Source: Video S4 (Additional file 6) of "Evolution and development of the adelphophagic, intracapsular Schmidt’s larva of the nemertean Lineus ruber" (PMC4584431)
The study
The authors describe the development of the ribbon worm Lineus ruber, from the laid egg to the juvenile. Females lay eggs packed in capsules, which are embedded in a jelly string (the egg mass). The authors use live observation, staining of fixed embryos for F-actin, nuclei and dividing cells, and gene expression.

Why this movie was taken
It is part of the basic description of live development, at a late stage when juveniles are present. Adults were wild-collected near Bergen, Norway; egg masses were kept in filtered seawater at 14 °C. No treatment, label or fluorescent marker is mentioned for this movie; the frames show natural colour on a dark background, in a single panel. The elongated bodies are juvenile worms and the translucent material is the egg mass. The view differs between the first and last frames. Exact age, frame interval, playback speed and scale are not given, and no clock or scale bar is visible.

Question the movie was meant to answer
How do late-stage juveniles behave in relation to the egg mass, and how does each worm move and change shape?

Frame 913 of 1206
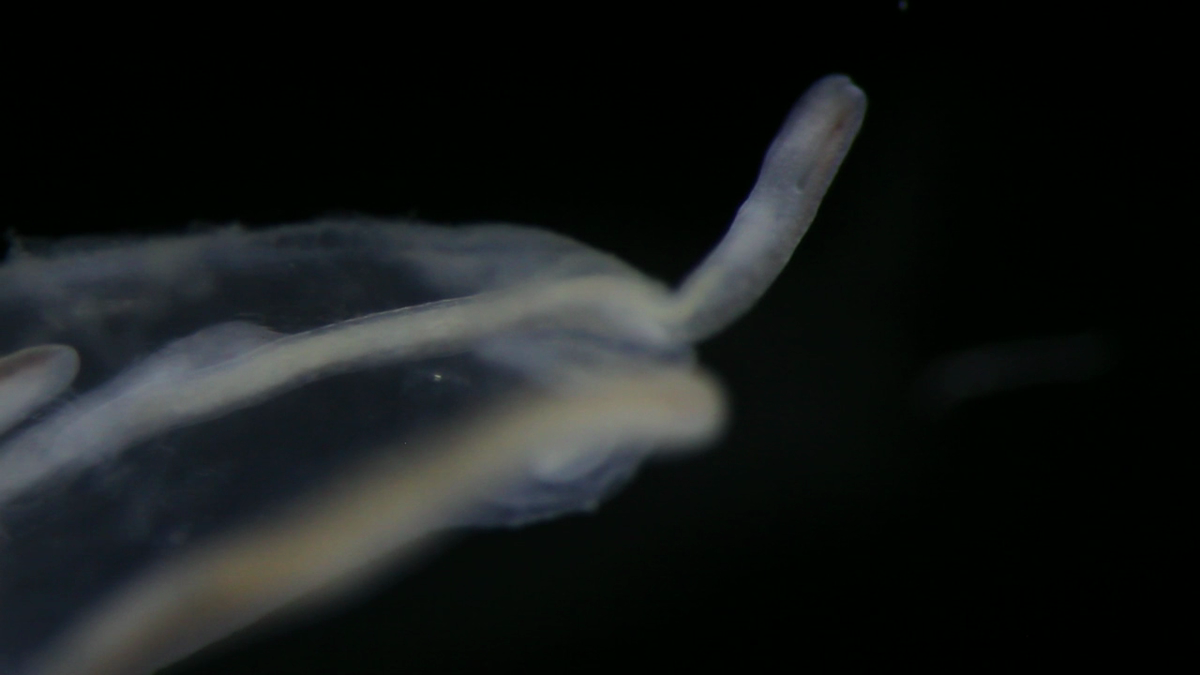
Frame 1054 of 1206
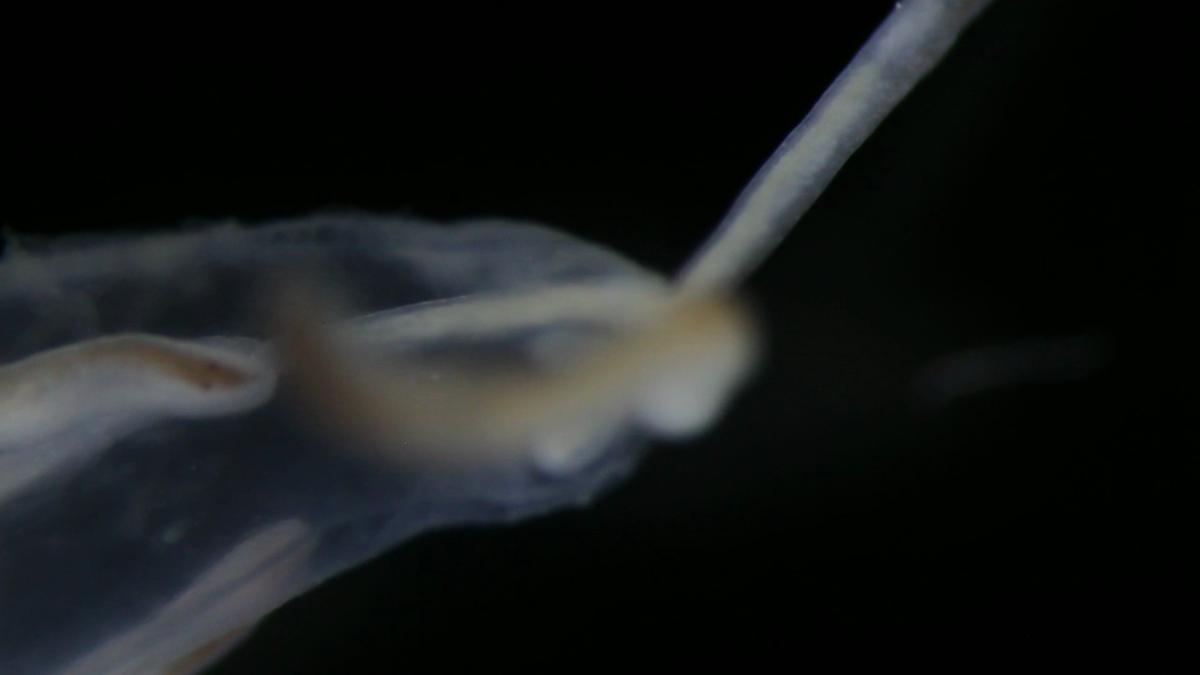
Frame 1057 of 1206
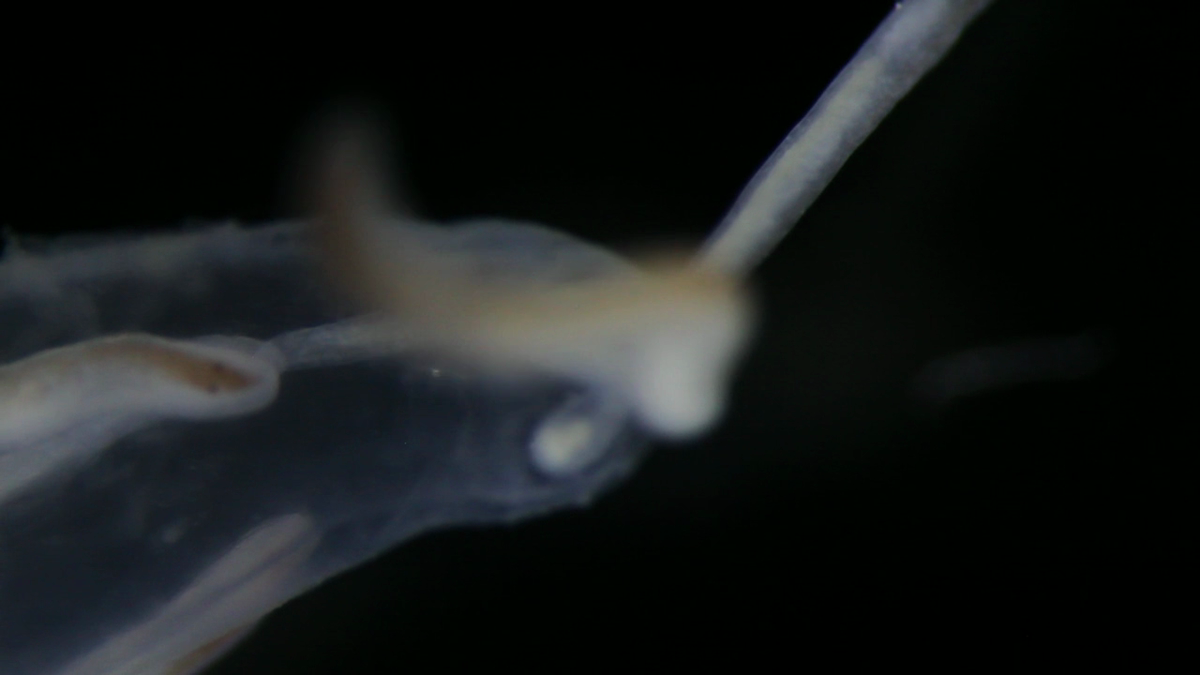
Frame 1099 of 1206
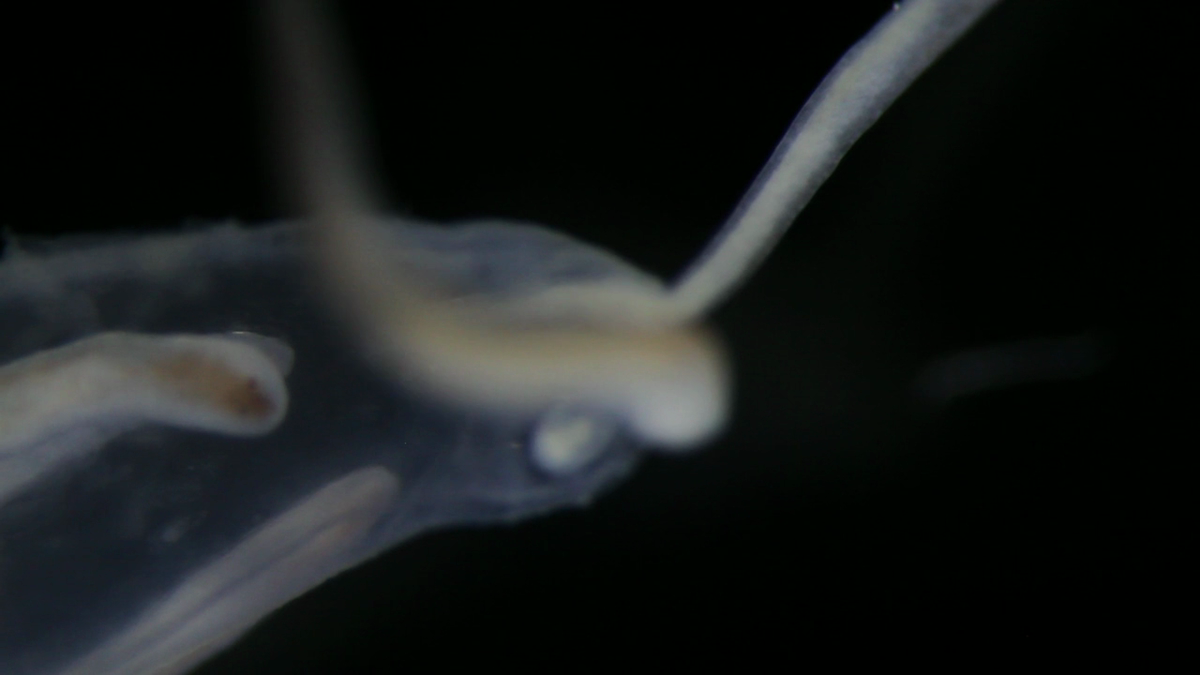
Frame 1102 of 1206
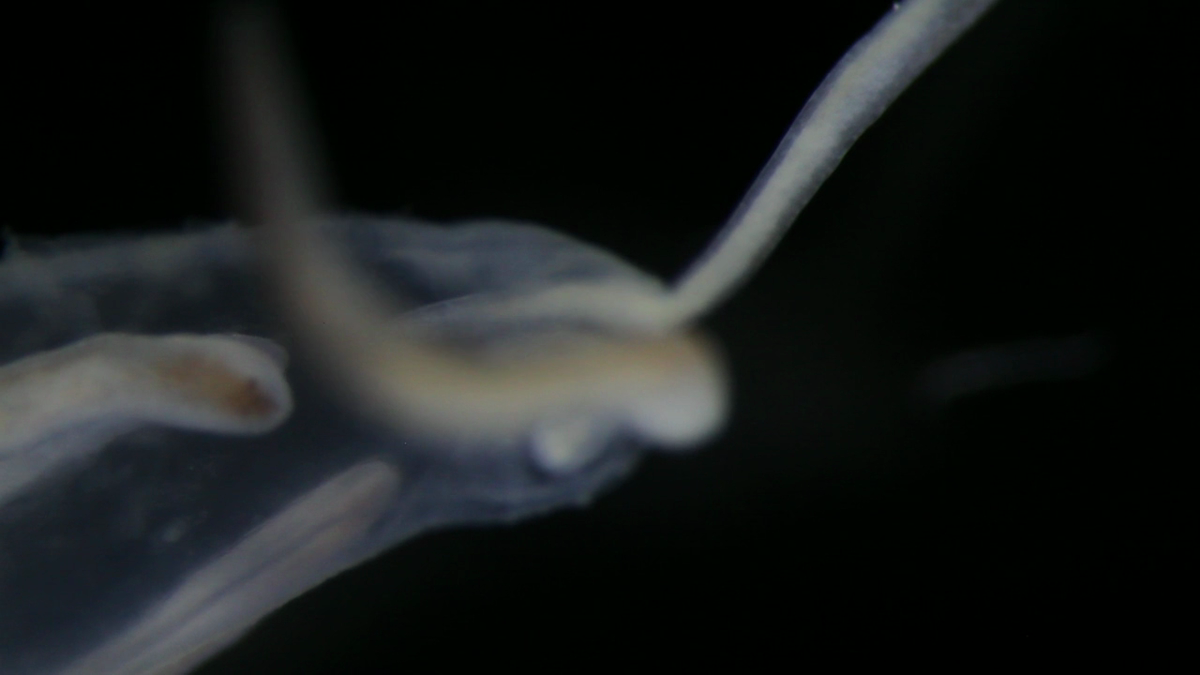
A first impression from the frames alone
The broad worm's fixed 'rear' may be a hairpin, with its tail still pinned in the jelly. Seen: the pale end stays close to where the stout worm emerged earlier. At about 1057-1066 it looks like a folded bulb, with a translucent wedge tapering from it back into the jelly. A pale haze lies near this place in other frames (913, 1054, 1135) and is absent by 1169. Inference: this worm may have come out of the first exit and doubled back over the outside, so the pivot would be tissue gripped by the hole and not an adhesive tail. It could then be the stout worm, but the cut hides identity. The notes assume a free rear lying outside.

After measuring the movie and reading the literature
Hatching worm doubles back, tail still in jelly
One young ribbon worm that looks as if it lies loose on its egg jelly is probably still hatching: its body seems bent back over the outside while a tapering tail remains inside, and that tail withdraws, extends inward again and withdraws once more.

What cannot be tested comes first. The opening in the jelly is never in focus with this worm in it, so nobody can trace its body through the hole. A test that might have helped failed: from frame to frame, the bulb at the opening does not move in step with the wedge behind it.

With that limit, the movie shows one broad juvenile (1 of 1) swinging over the end of its egg mass while its pale rear stays near one spot. At 1057-1093, when the body is lifted away, a translucent wedge runs from the pale bulb into the jelly, with an opaque core leading into the bulb. It has the colour of worm tissue and resembles the tail of a second, pale worm leaving in the same shot. The head is at the far end, where the tip is brown at 1048. The simplest account is a half-hatched worm folded back over its own egg mass. I give this 78%; the chief rivals are a free rear lying outside and another juvenile behind the bulb, about 10% each.

One part of the first reading needs changing. The tail is not held at one length. Its edge moves toward the opening from 901 to 946, is not seen at 1024-1036, extends inward from about 1039 to 1090, and withdraws from 1108 to 1144. Jelly texture stays nearly still meanwhile and a control patch changes far less. During four decoded frames of the inward movement, 1045-1054, the upper contour hardly shifts, which favours extension along the tail's own axis over a sideways swing; a swing stays possible. Whether the opening grips the body, whether mucus holds it, and what drives the tail are untested. At 1171-1204 a smooth rounded tip is seen with no wedge, so the tail may be nearly out or hidden.

Whether this is the stout worm seen before the cut is open, at about 65%. Width and rough exit place agree, but the jelly tip moved across the dissolve and colour does not separate this worm from another juvenile.

None of the four other movies opened shows a juvenile leaving an egg mass. The paper captions this movie as hatching and shows a worm half out in Fig. S2J; the passages and figures looked at (Figs 2, 3, 6, S2) show no doubling back. What is left as new is a detail of ordinary hatching in one animal, without scale or clock. Filming emerging worms in focus from the side would settle it.

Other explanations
(a) Free rear lying outside, held by mucus (about 0.10): for, a rounded tip without wedge at 1006-1018 and 1171-1204; against, the core joining wedge to bulb at 1078-1090. (b) Wedge is another juvenile behind the bulb (about 0.10): for, other worms are present and the bulb-wedge coupling test was negative; against, the core leading into the bulb, no head on the wedge, and the pale worm's tail being a separate track above it. (c) Jelly fold, blur or exposure (about 0.02): exposure changes the control patch modestly, but the edge moves over 100 px while jelly stays put. (d) Within the main reading, a sideways swing and not an inward extension at 1039-1063: about 0.3. Identity rivals: colour does not discriminate. RGB fractions are 0.348/0.344/0.308 (stout), 0.340/0.341/0.319 and 0.320/0.336/0.344 (bent), but another juvenile in the jelly gives 0.361/0.332/0.306.

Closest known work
PMC4584431 (source, opened): nearest. Same: hatching from the egg mass at about 40 days, a worm half out (Fig. S2J). Left as new: the fold back over the outside and the out-in-out movement of the tail, in one worm. PMC10995723 (opened at passages): treefrog embryos that emerge part way and stay trapped in jelly, sometimes temporarily; a different animal, and stuck. PMC9923007 (opened at passages): worms anchor one region while another advances; general mechanics, nothing on hatching, and anchoring was not tested here. Five searches found no account in nemertean juveniles; older monographs lie outside this library.

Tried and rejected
Bulb-wedge coupling, which my first version judged by eye to be in step: not supported when measured, so that claim is withdrawn. Phase correlation across the cut was inconsistent (5-38 px). Outline rows show the jelly tip moved or deformed unevenly across the cut (about 15-30 px at y=340, 37-46 at y=360, 48-66 at y=490; rows crossed by a worm left out), so agreement of exit position is only approximate and my earlier '50 px, mostly shared drift' is withdrawn. Widths: stout 56-65 px, bent 59-72 (970) and 65-68 (1066-1099), pale 38-55; oblique values at 985-1000 (86-119) discarded. Colour did not identify the worm. A tail pinned at one length was rejected.

